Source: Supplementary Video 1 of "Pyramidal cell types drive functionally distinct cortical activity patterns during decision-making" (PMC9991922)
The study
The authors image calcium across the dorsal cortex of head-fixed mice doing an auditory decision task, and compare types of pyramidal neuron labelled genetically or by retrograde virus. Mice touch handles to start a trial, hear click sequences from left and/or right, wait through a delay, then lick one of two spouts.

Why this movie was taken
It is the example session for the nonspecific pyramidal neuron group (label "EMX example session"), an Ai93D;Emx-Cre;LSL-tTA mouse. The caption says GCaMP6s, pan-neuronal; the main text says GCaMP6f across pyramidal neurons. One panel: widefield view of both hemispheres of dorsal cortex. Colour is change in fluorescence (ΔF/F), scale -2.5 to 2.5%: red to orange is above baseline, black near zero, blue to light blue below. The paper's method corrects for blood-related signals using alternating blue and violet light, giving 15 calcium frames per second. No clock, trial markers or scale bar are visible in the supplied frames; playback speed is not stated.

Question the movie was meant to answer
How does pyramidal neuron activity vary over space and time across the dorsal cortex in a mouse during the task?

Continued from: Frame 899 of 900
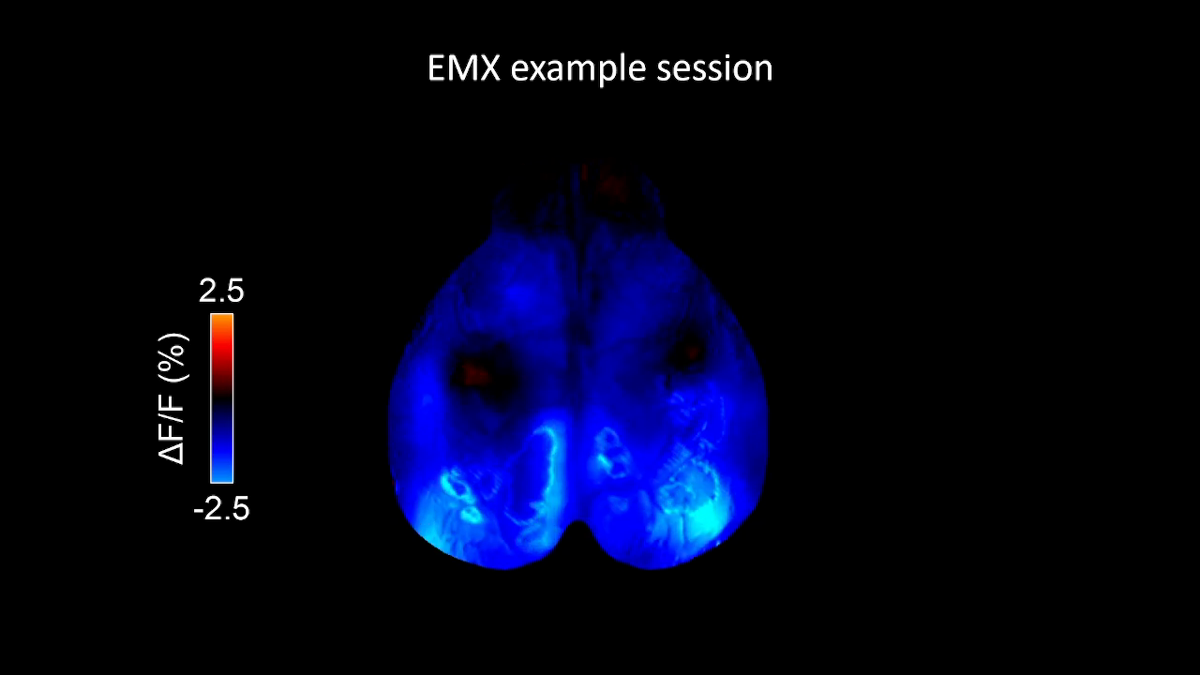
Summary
Pyramidal neurons across the dorsal cortex combine widespread rises and falls with local activity in limb, visual, midline and frontal areas. Shared thalamic, callosal or arousal input probably couples the hemispheres, while separate sensory and movement inputs shape each area.

Five abrupt replacements, at 105–107, 273–275, 451–453, 617–619 and 795–797, are probably joins between trials, spaced 166–178 frames apart. Between them every change is graded, so each stretch can be read as continuous. The Fezf2 and PlexinD1 example movies show similar abrupt replacements.

In every stretch that follows a join, a limb-dominated wave centred on probable forelimb cortex peaks 32–82 frames after it (near 189, 317, 485, 653 and 847); further limb peaks come near 245, 767 and 879. Before every join, frontal and far-lateral cortex peak together 28–44 frames ahead of it (near 61, 241, 423, 589 and 761), often with visual cortex active. Broad lows separate these states, and the movie ends in one, sparing small forelimb spots (899). Vessel-like outlines leave the depth of the lows uncertain.

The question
The movie answers partly. It shows clearly that pyramidal activity is neither uniform nor fixed: limb, visual, midline and frontal areas rise and fall separately on top of a shared fluctuation. Frame 273 has active midline and lateral visual cortex beside low limb cortex; 665 has limb peaks amid a broad rise, with one medial visual area just below baseline; 453 and 899 are mostly low. Activity is broadly bilateral but often unequal.

It only hints at how this relates to the task. An early limb wave and a later frontal–lateral rise would fit handle contact and then licking: in other mice doing a similar task, forelimb somatosensory cortex is active on both sides around the handle grab, and mouth somatosensory and secondary motor cortex around licks [PMC7179949]. But there are no trial markers, the full time courses of the four complete stretches line up only weakly, and frontal cortex also rises in limb waves, so no pattern can be tied to handles, clicks, delay or licking. One nonspecific group also cannot separate pyramidal types. Emx1-Cre;Ai93 mice can show brief, very large epileptiform events [PMC5604087]; the waves here build and fade over tens of frames, so they do not resemble these, although the display saturates at the highest peaks.

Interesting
First, limb dominance switches hemispheres within a wave (185–209, 485–515 and by 779). The paws may contact the handles at different times, or callosal interaction may pass the lead. I am confident of the switch, not its cause. Paw video with handle-force recording, then silencing one forelimb area, would test this.

Second, medial and lateral visual cortex separate. A medial pair dips while lateral visual cortex is active (273), and one medial area dips as the opposite lateral one exceeds the scale (665). Higher and primary visual areas may receive different drive or compete. Confidence is moderate; retinotopic mapping, eye tracking and recordings in darkness would help.

Third, the probable olfactory bulbs tend to follow limb cortex, best matched at delays of 2–18 frames in the first five stretches, but stay low in the waves near 245 and 767. Other work found bulb signal informative about paw position, perhaps through linked nose movements [PMC7179949]; delayed blood signal is the alternative. Confidence is low. Recording respiration, inspecting the violet channel and imaging a calcium-insensitive fluorophore would distinguish them.

